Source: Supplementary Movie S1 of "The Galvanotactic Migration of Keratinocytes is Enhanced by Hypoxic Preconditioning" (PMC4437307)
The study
The authors culture primary keratinocytes from newborn BALB/c mouse skin on fibronectin, keep them in low oxygen for some hours, then apply a direct-current electric field (EF) in a chamber and track single cells by time-lapse imaging.

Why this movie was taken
It compares oxygen levels used before the field. Cells were kept for 6 hours in normal culture (Nor, top left), 5% oxygen (5%H, top right), 2% oxygen (2%H, bottom left) or 1% oxygen (1%H, bottom right), then all were exposed to 50 mV/mm for 3 hours under normal oxygen. Transmitted-light greyscale images, no fluorescent marker. The arrow at the top gives the EF direction: positive pole left, negative pole (cathode) right. Images were taken every 3 min; the printed clock runs from 0 to 180 min. Coloured lines with yellow arrowheads, seen in the last frame, are drawn cell tracks and their directions. Scale bar 50 µm.

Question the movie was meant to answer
Does the oxygen level before the field change how keratinocytes move in it, in direction or in speed?

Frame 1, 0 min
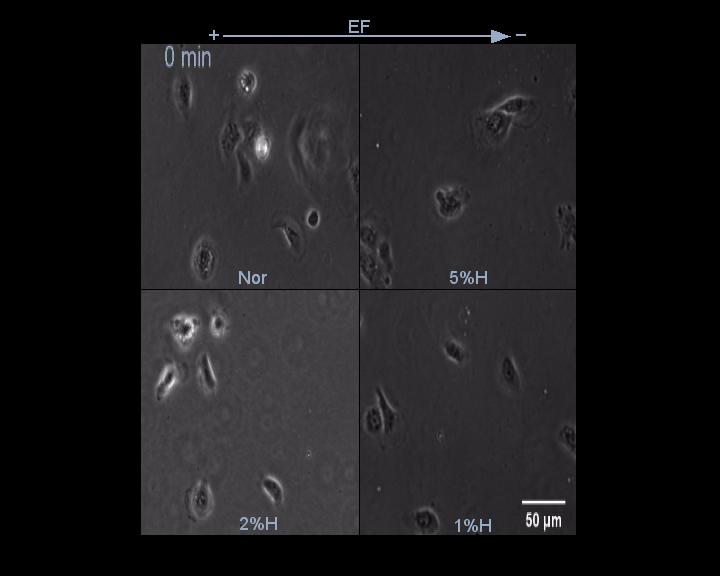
These are primary mouse keratinocytes, the epidermal cells that crawl to resurface a wound. They grip fibronectin through integrins, push a thin actin-filled lamellipodium forward and pull the cell body after it with myosin. Broken skin short-circuits the epithelium's own voltage and creates a lateral field pointing into the wound. In other studies mouse keratinocytes crawl toward the cathode of such a field, and EGFR redistribution and PI3K build-up at the front have been implicated (PMC7163358). At 50 mV/mm the cue is modest, which leaves room for a response to be strengthened or weakened. Wounds are also short of oxygen, so the experiment asks whether 6 hours of hypoxia primes this response. Because all cells now have normal oxygen, an oxygen effect must be carried over from before, perhaps through HIF-1α or reactive oxygen species, although separately cultured cells can also differ by chance.

At the start, the cells are mostly single or in small groups, and every condition includes attached, spread cells. Many look elongated across the field axis, but rounded cells look drawn out the same way, so the panels are stretched in that direction and this is not alignment. One small normal-oxygen cell already spreads a thin lamella from one side of its bright-edged body, so polarity predates any field response. A few rounded, bright-edged cells are weakly attached, dividing or dying. A single frame shows neither direction nor speed, so this is the baseline.

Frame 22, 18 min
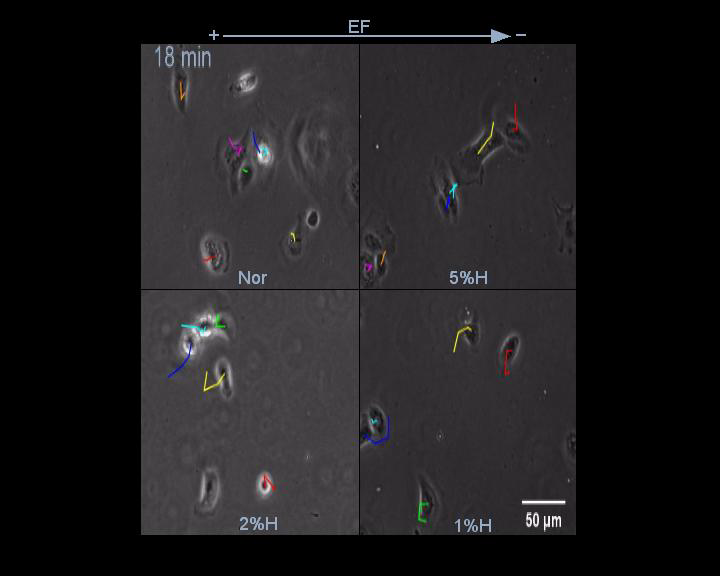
The hypoxia-treated keratinocytes are already travelling farther than most normal-oxygen cells, but consistent steering toward the cathode has yet to appear in every group. In 18 min, several hypoxia-treated cells move about 20-45 µm, while most normal-oxygen tracks stay within 15 µm. At 2%, three of the upper four cells shift clearly cathodally; the fourth shifts only slightly, and the lower cell rounds up and ends slightly toward the anode. At 5%, the upper pair moves mainly across the field, one cell drifting anodally. At 1%, one cell advances toward the cathode while another curves toward the anode.

Motility may therefore precede alignment: actin turnover and adhesion release probably run faster after hypoxia, while field sensing is still biasing protrusion. In the 2% group, cells round up and respread within minutes, so roundness there reflects loosened adhesion rather than death. With so few cells and a short interval, chance differences remain possible.

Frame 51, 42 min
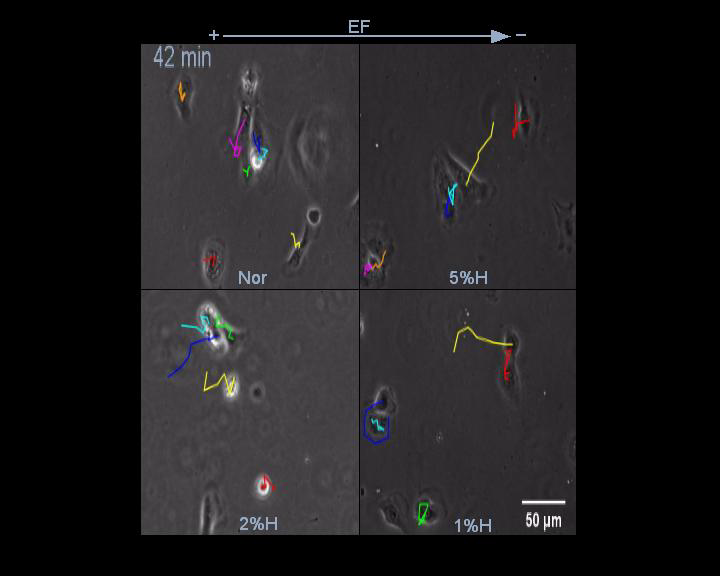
Cathodal steering now shows in individual hypoxia-treated keratinocytes, but contact with neighbours still redirects others. One 1% cell travels about 50 µm almost straight to the cathode, slowing as it reaches another cell. One 2% cell advances about 30 µm cathodally into its cluster, while nearby cells gain less ground through zigzags.

The 1% cell that had turned anodally now circles back around its neighbour, so its earlier turn was part of an orbit rather than anodal steering. The travelling 5% cell still moves across the field and slightly anodally until it spreads against a pair of cells. Cadherin contacts or local suppression of Rac-driven protrusion may be outweighing this modest field.

Most normal-oxygen cells still make little headway; one moves about 25 µm, but mainly across the field toward a neighbour. They can therefore crawl without visibly following the field. The lower 2% cell stays rounded throughout, so rapid respreading does not apply to it; poor attachment or mitosis is possible.

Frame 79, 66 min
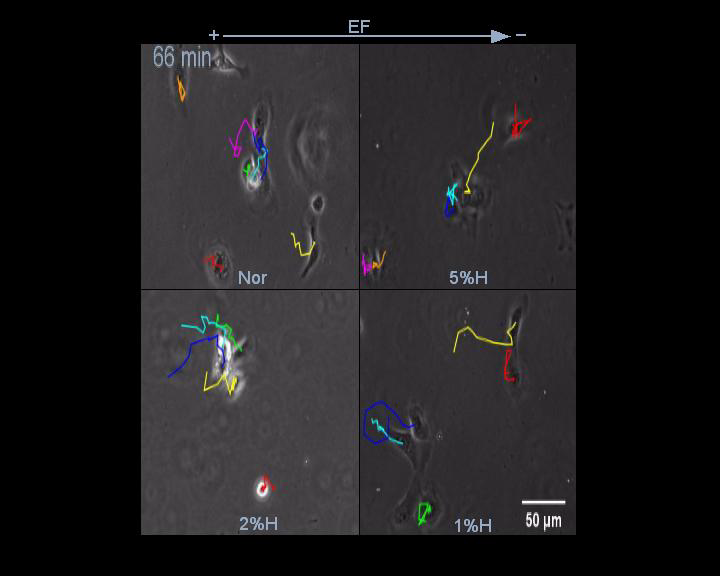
One touching pair of 1% keratinocytes now shows the clearest cathodal steering. The orbiting cell leaves its loop and advances about 35 µm toward the cathode; its slower partner follows by roughly 25 µm and spreads out, reaching toward the cells below. A plausible reading is that the field now biases where PI3K and Rac sustain protrusion, turning circling into directed travel. The other 1% cells gain little, so this is not yet a group response. Contact may still override the cue: the cell that raced cathodally earlier now stretches and turns across the field, away from the neighbour it met.

The 2% cells pack into a column across the field, so much of their movement goes into rearrangement with only modest cathodal gain. The travelling 5% cell nearly stalls against its pair.

Normal-oxygen cells are not immobile: one elongated cell shifts about 20 µm cathodally, yet an untracked neighbour rounds up, releases from its group and respreads toward the anode. Their motility so far lacks a shared direction.

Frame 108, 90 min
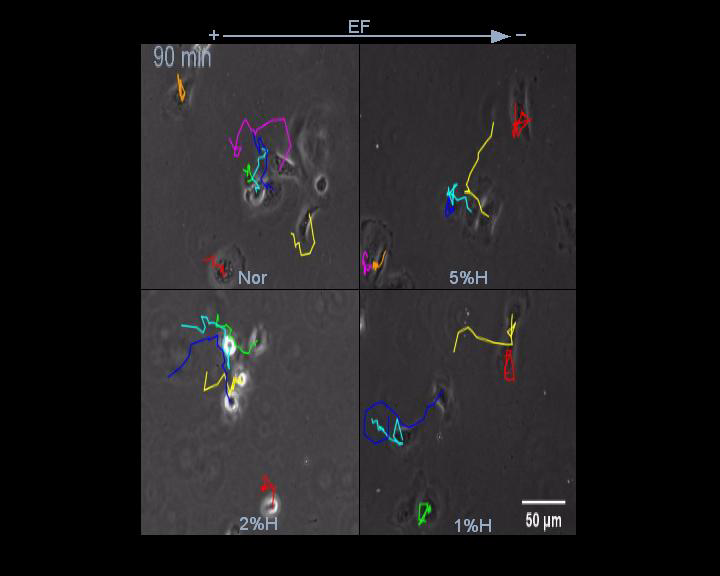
Keratinocytes that break contact now travel farthest, and cathodal bias extends beyond the 1% pair. The former orbiting 1% cell leaves its partner and crawls about 45 µm diagonally, roughly 35 µm of it cathodally; the partner withdraws its long process and stalls, while the other tracked 1% cells make little net cathodal progress. At 5%, the travelling cell and a neighbour each gain about 15-25 µm cathodally.

The 2% column breaks apart, leaving three rounded cells as another advances about 15-20 µm cathodally. Contractility probably outpaces adhesion there. The lower rounded cell also shifts about 15 µm, mostly across the field, without dividing, favouring weak attachment over mitosis.

One normal-oxygen cell elongates, leaves its cluster and goes about 30 µm cathodally before turning across the field and spreading. Normoxic cells can thus move quickly once released; this one simply does not hold its heading.

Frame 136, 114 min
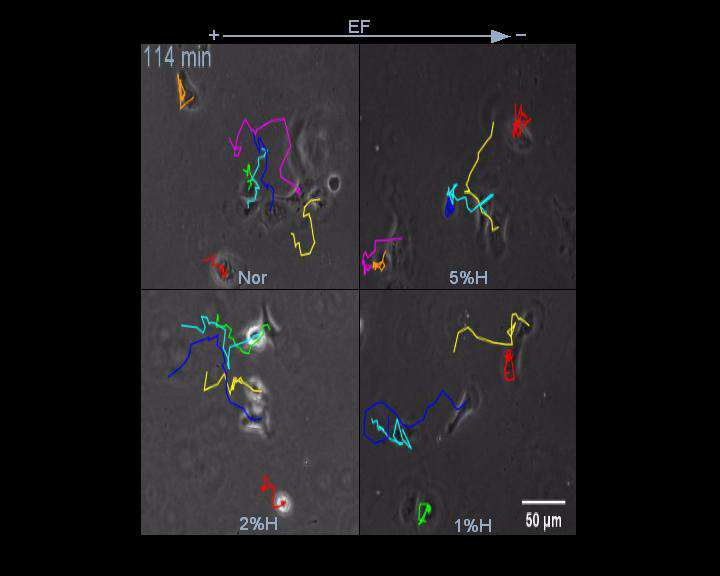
The 2% keratinocytes now share a cathodal heading: the four upper cells gain about 15-35 µm and the lower rounded cell about 12 µm. Contact no longer blocks progress. Two respread from about 100 min and advance while touching, and a third stays rounded as it catches a spread neighbour. The field is probably biasing new adhesions and protrusions as cells regain grip. Passive drift could contribute in rounded cells, since an untracked round normal-oxygen cell also shifts about 15 µm cathodally, but it explains less well the spread cells' advance.

At 1%, the former orbiting cell gains about 27 µm cathodally while elongated obliquely, and the cell that had turned across the field resumes by about 20 µm; others barely progress. One 5% cell leaves its partner and travels about 40 µm cathodally, mostly after 102 min.

Normal-oxygen cells still move, but clustered ones shift largely across the field, so the contrast increasingly looks directional as well as motile.

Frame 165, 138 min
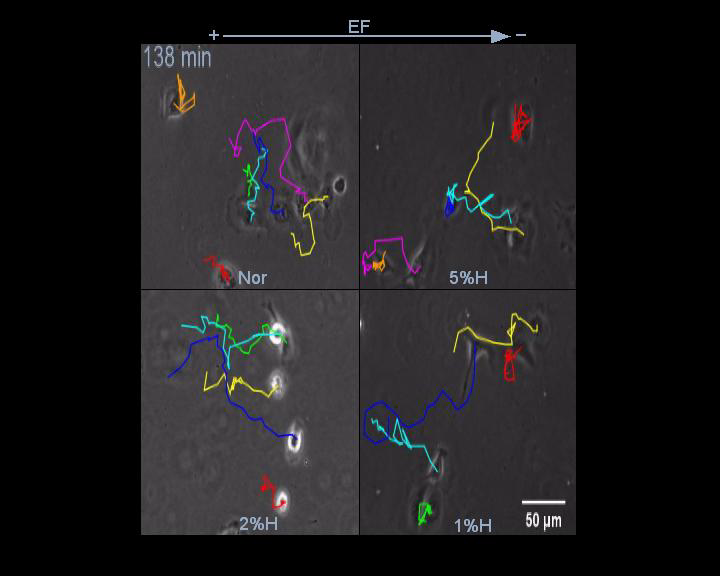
The 2% keratinocytes sustain their cathodal heading even after losing contact. The lower pair in the column separates by about 126 min, and its leading cell gains some 40 µm cathodally while alternating between rounded and partly spread; the other three upper cells gain about 15-25 µm. The isolated rounded cell below barely moves over the same period, which weakens passive drift as an explanation. Brief cycles of contraction and re-adhesion, biased toward the cathode, are more likely.

At 5%, two cells travel about 20-30 µm cathodally side by side, while a third leaves its partner diagonally; others stay put. At 1%, motility and steering come apart: the former orbiting cell stretches and covers about 50 µm, nearly all across the field, whereas its stalled partner finally pulls free and goes about 30 µm cathodally.

Normal-oxygen cells mostly shift under 20 µm, and one reverses anodally after a cathodal step. Rapid crawling therefore does not guarantee a cathodal heading, even after hypoxia.

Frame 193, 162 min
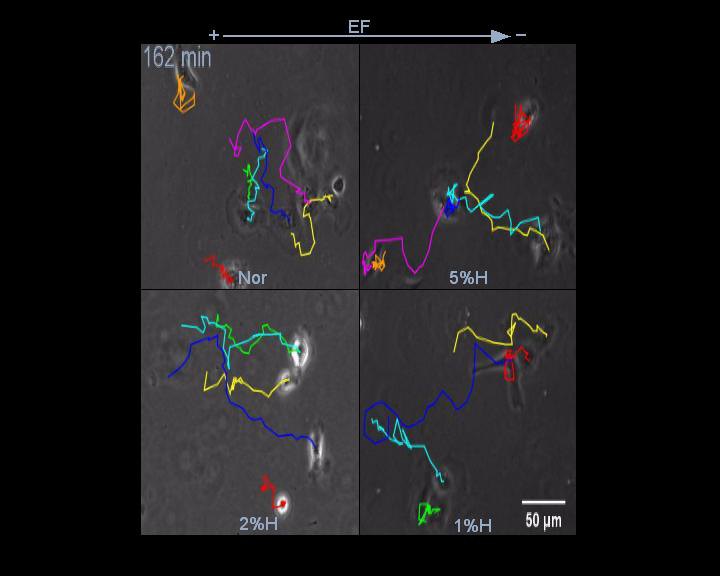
A 1% keratinocyte recovers its cathodal steering, suggesting that the field can re-bias protrusion after a detour. The former orbiting cell turns by 144 min and gains about 40 µm cathodally, drawing out a long trailing process as it reaches a neighbour; its sideways run was therefore not a lasting loss of steering. The other 1% cells advance only modestly.

At 2%, two upper cells close onto each other. The spread one draws in by about 153 min until only a crescent remains beside its rounded partner, and they advance together by about 25 µm; whether one overlies the other cannot be told here. The leading cell respreads and lengthens across the field while gaining about 20 µm cathodally, so elongation need not mark travel direction: a broad front can lie perpendicular to it. The isolated lower cell stays put, again arguing against drift.

The paired 5% cells gain about 30 µm cathodally. A third stretches, then shortens against a neighbour after about 55 µm, more across the field than along it, probably as myosin retracts its rear. Most normal-oxygen cells barely move.

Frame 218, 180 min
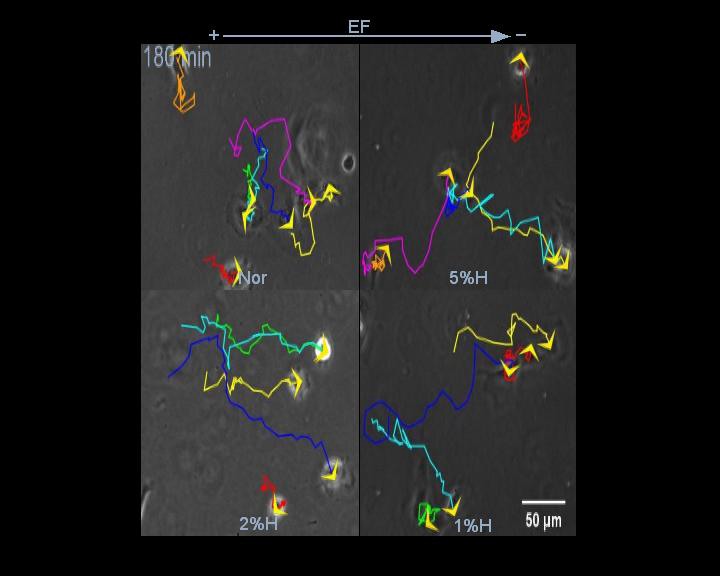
Hypoxia-treated keratinocytes end with the largest cathodal gains, but priming is not uniform. Over 3 h, the four upper 2% tracks gain roughly 105-190 µm cathodally; the best 5% and 1% cells gain about 120 and 140 µm, while others in those groups and the lower rounded 2% cell gain under 30 µm. Normal-oxygen cells range from slightly anodal to about 90 µm cathodal. Two of the 2% tracks finish on a single compact, rounded body, visible from about 165 min, so their last advances are not independent; stacking, engulfment or fusion cannot be told apart here.

In the last 18 min, the leading 2% cell stays stretched until 174 min, then abruptly rounds up at one end of its long axis and begins respreading, probably by myosin-driven release of the other end; this jump is mostly across the field. At 1%, a broad process extending across the field withdraws by about 174 min, while the long trailing process thins but persists. A previously confined 5% cell rounds up, fans out a lamella and crawls about 35 µm across the field, so loosened adhesion alone does not supply heading. Hypoxia may enhance both adhesion turnover and field sensing, perhaps through reactive oxygen species, but few cells and no field-free panel limit that inference.

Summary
Keratinocytes crawl by pushing out actin-driven lamellipodia, gripping fibronectin and pulling the rear in with myosin. In other studies of mouse keratinocytes, a field directs this crawling toward the cathode (PMC7163358). Here movement preceded consistent steering. By 18 min, several hypoxia-treated cells had moved 20-40 µm, some sideways or anodally. By 42 min, one 1% cell had run nearly straight to the cathode while another orbited its neighbour. That cell left its partner by 90 min, detoured across the field by 138 min, then turned back cathodally.

The upper 2% cells formed a cluster and shared a cathodal heading by 114 min, advancing through repeated rounding and respreading; two of them closed into one compact body by about 165 min. Two 5% cells travelled cathodally together from about 114 to 180 min, while others there remained confined or moved across the field. Normal-oxygen cells crawled too, but most gained less than 50 µm cathodally in 3 h. Contact, adhesion turnover and field sensing probably competed throughout.

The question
Partly. Earlier hypoxia goes with larger cathodal displacement, and the direction effect is clearest at 2%. By 180 min, four of five tracked 2% cells had gained over 100 µm, although two share one end point; three of six 5% cells and three of five 1% cells had gained over 80 µm, against one of seven normal-oxygen cells. Speed is less certain: positions taken every 18-24 min give averages near 28 µm/h after normal oxygen and 43-50 µm/h after hypoxia, but the ranges overlap widely. The 5% cells crawl faster on average without holding the cathodal heading as well as the 2% cells, so motility and steering are separable. The response does not rise steadily as oxygen falls. This movie has no field-free panel; in another recording of the study, 2% cells without a field still wander in long loops but gain nothing cathodally, so their cathodal heading here probably needs the field. Few cells and unequal contacts prevent a firm conclusion.

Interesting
The 2% cells repeatedly round and respread while advancing. Hypoxia may raise contractility or adhesion turnover. Confidence is moderate for the behaviour but low for its cause: several were bright and compact at 0 min, and 1% cells stayed flatter. Replicate cultures with paxillin imaging and ROCK inhibition would test this.

Contact sometimes holds cells back, as in the orbiting 1% pair before about 48 min, yet that pair then advances while touching, the 5% pair travels together, and two 2% cells close into one body and keep advancing. Contacts may either suppress or coordinate protrusion. Confidence is moderate that contact matters, low for the mechanism and for what the merged 2% body is. E-cadherin blockade, isolated-cell controls with Rac reporters, and two-colour membrane labels could separate these effects.

Every group contains nearly stationary cells, including 1% and 5% cells beside good migrators. Differentiation state, adhesion or uneven hypoxic signalling could set responsiveness. The heterogeneity is clear; its source is a guess. Tracking cells with a HIF reporter, then staining for keratin 14, keratin 10 and integrins, would test it.

